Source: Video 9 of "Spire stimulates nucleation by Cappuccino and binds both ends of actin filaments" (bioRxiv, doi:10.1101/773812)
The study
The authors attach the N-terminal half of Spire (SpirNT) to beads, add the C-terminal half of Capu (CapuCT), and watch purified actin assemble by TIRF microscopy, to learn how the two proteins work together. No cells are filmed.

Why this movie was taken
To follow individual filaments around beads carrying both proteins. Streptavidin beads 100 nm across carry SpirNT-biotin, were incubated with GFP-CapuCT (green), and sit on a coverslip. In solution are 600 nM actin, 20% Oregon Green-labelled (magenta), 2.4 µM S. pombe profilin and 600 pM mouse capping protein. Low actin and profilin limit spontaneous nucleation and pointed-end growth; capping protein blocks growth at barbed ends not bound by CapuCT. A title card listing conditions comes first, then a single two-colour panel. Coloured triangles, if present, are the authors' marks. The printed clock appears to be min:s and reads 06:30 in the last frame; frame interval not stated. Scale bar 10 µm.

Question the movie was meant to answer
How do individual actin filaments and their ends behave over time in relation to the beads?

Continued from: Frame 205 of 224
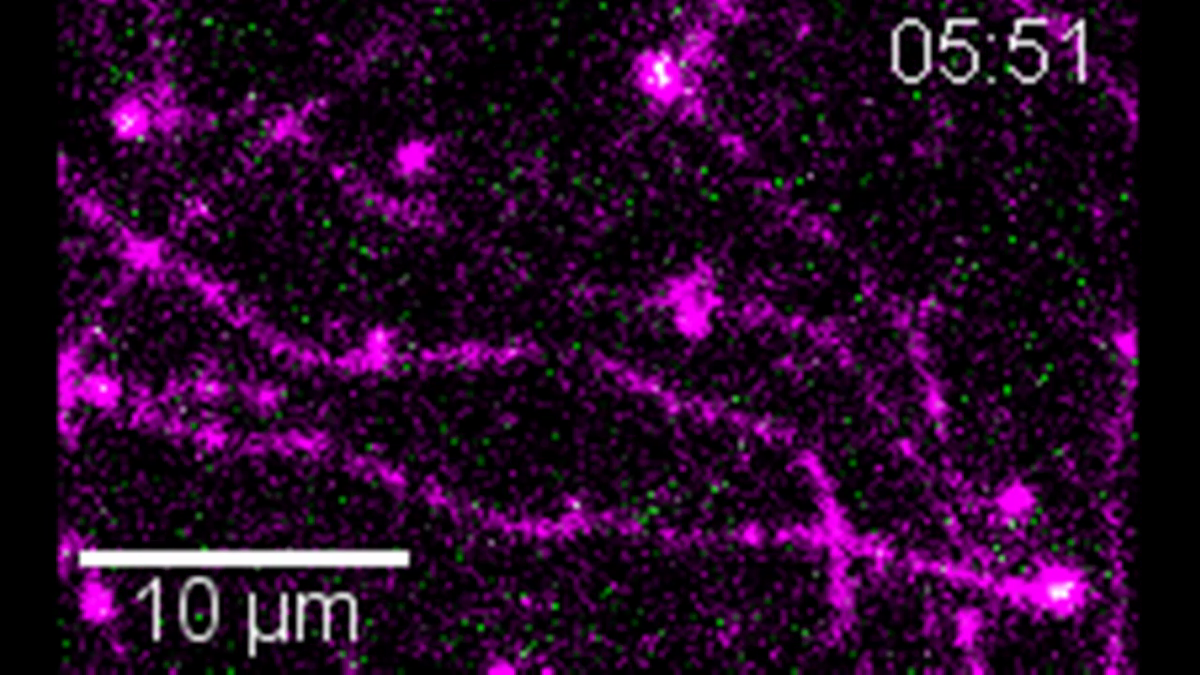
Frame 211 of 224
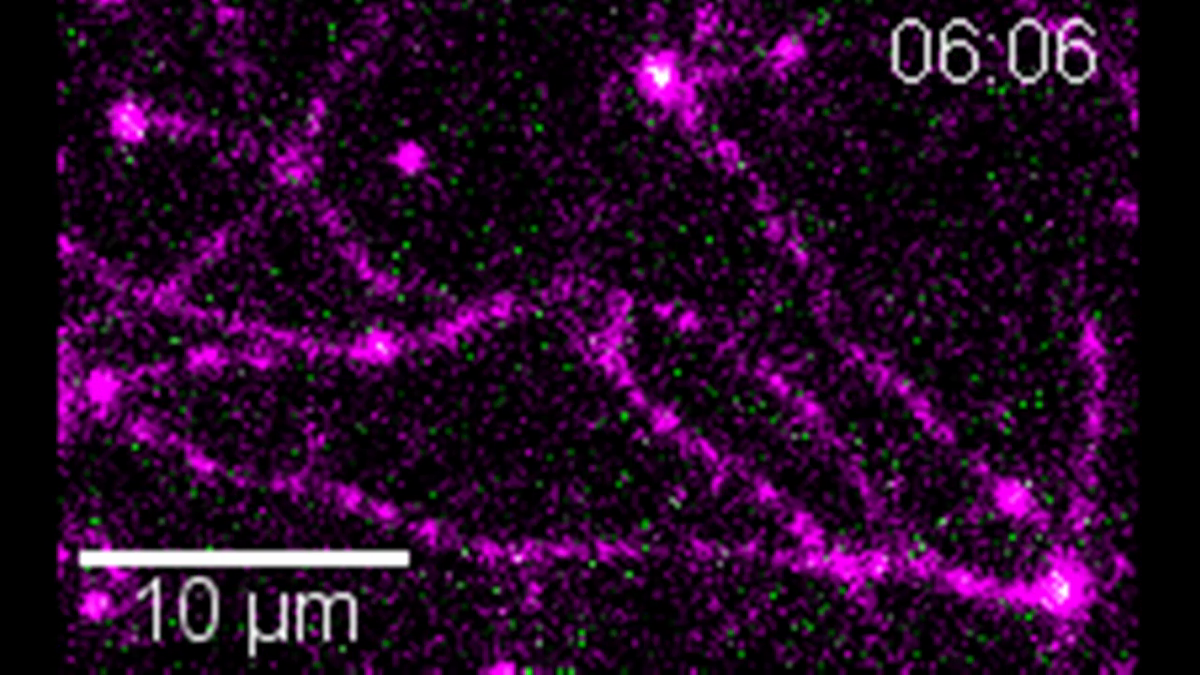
The arc is separating into independent filaments, while the original bead still holds its long shaft. By 06:00 two strands curve side by side where one was visible, and by 06:06 one is nearly straight, ends or bends near the middle of the former arc, and merges obliquely with the bead's shaft. The hanging end is gone, probably swung in line with that shaft or out of the TIRF layer. Nothing here requires severing or joining.

The second bead keeps its filament, now about 3 min 27 s after contact. At 06:06 a nearly straight line runs some 17 µm from it to the original bead's neighbouring spot and on toward the bead itself, about 20 µm in all, the same span as at capture. The middle was broken at 06:00 and remains thin, so two aligned filaments are possible, but one bridge held at both ends is the simpler reading. The third bead also keeps a shaft.

The original bead's further long filament again appears to meet its far spot at 06:06, having passed beside it at 06:00. That reopens contact without showing capture.

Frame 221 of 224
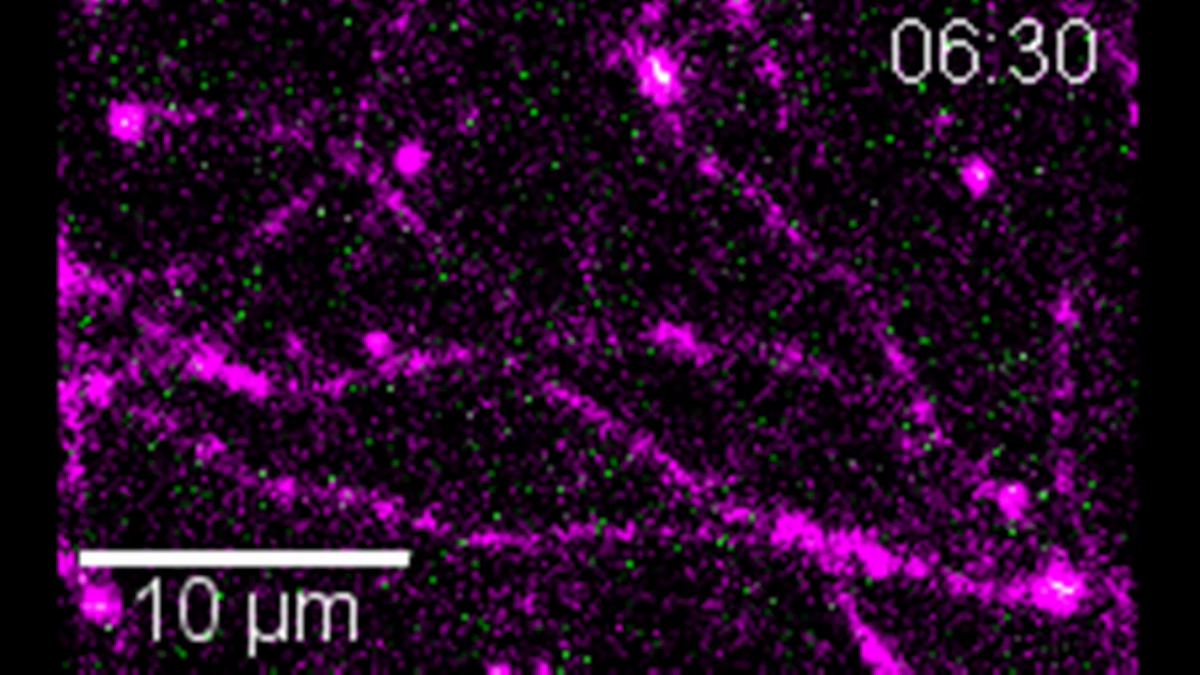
The original bead still grips its long filament, while a former arc strand swings freely over it. At 06:15 this strand crosses the bead's shaft and extends about 2 µm beyond. By 06:21 a short strand points back from the shaft, and by 06:30 strands lie bundled along it, with another piece projecting across. The oblique merger I described at 06:06 is therefore better read as a crossing; no branch or join is needed.

The second bead keeps a filament about 3 min 51 s after contact. Its outer part lines up with the original bead's neighbouring spot at 06:21–06:24, then curves and fades short of it by 06:30, so that spot shows no secure capture. A fainter shaft still leaves the third bead.

Over the recording, two filaments held by the original bead grew at their far ends, at about 30 subunits per second, until they reached other beads. They have since kept their length while held at both ends. Retention of pointed ends by SpirNT, elongation by CapuCT at free barbed ends, and capture that ends growth fit best. Nucleation at the bead was not seen, and the protein at each end was not directly resolved.

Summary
SpirNT on each bead recruits GFP-CapuCT, whose FH2 dimer can carry a filament's barbed end, while capping protein blocks unprotected ones. Filaments were already long at clock zero, when at least four converged on the original bead, so their origin was not seen. Two of them grew steadily: one from about 12.6 to 19 µm by 01:03, the other from about 15 to 33 µm by 03:21, at 0.08–0.09 µm, or roughly 30 subunits, per second (the authors report about 20). Patches along the shafts kept their distance from the bead in the first 50 s, so new subunits entered at the far ends.

The shorter filament stopped growing when it first met a second GFP-CapuCT-bearing bead (01:03–01:18). It left, touched again at 02:00, 02:15 and 02:18, and stayed from 02:39. The longer one touched a third bead at 03:24–03:30 and stayed from 03:51. Both spans then kept their lengths, about 20 and 34 µm, though they became faint among a bright arc and other filaments that settled into view from about 04:00. The original bead kept filaments to 06:30, even when it shifted between 01:24 and 02:24.

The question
The movie answers most of it. The original bead retains one end while the other grows away. The speed, about five times that expected of a free barbed end at 600 nM actin, and the fixed patches indicate that the far end is barbed and carried by CapuCT. The retained end is then pointed, held probably by SpirNT: in the authors' companion movies SpirNT beads alone also hold filaments, and a SpirNT bead captures a barbed end. Here the second and third beads capture the grown ends (02:39 and 03:51), and growth is no longer detectable. SpirNT replacing CapuCT there would explain this; in other work Spire's N-terminal half displaces a Fmn2-type formin and caps the end (PMC3934834).

Limits remain. No GFP was resolved at growing tips, so CapuCT there is inferred from speed. Nucleation was not filmed. Side-binding is not excluded, and crowding after 04:00 makes the continuity of both bridges less certain.

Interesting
First, the original bead's grip on filaments outlasted its grip on the glass. It moved in jumps of about 1 µm without losing them (01:24–02:24), so SpirNT's hold on pointed ends may bear load and pivot freely. I am fairly sure of the retention, but not of its strength. Pulling filaments with flow or an optical trap would test it.

Second, one filament stopped growing at its first, failed contact and stayed arrested for over a minute while its neighbour grew on. A brief touch by SpirNT may strip CapuCT and leave the end to capping protein. Confidence is moderate, because CapuCT could have fallen off by chance. Omitting capping protein, or using brighter labelled CapuCT, would test it.

Third, beads that both retain pointed ends and capture barbed ends can link up into a network with few components. In oocytes, Spire-bearing vesicles might connect an actin mesh this way, which is a guess. Beads with SpirNT lacking its barbed-end-binding WH2 domain should still retain filaments but lose capture.

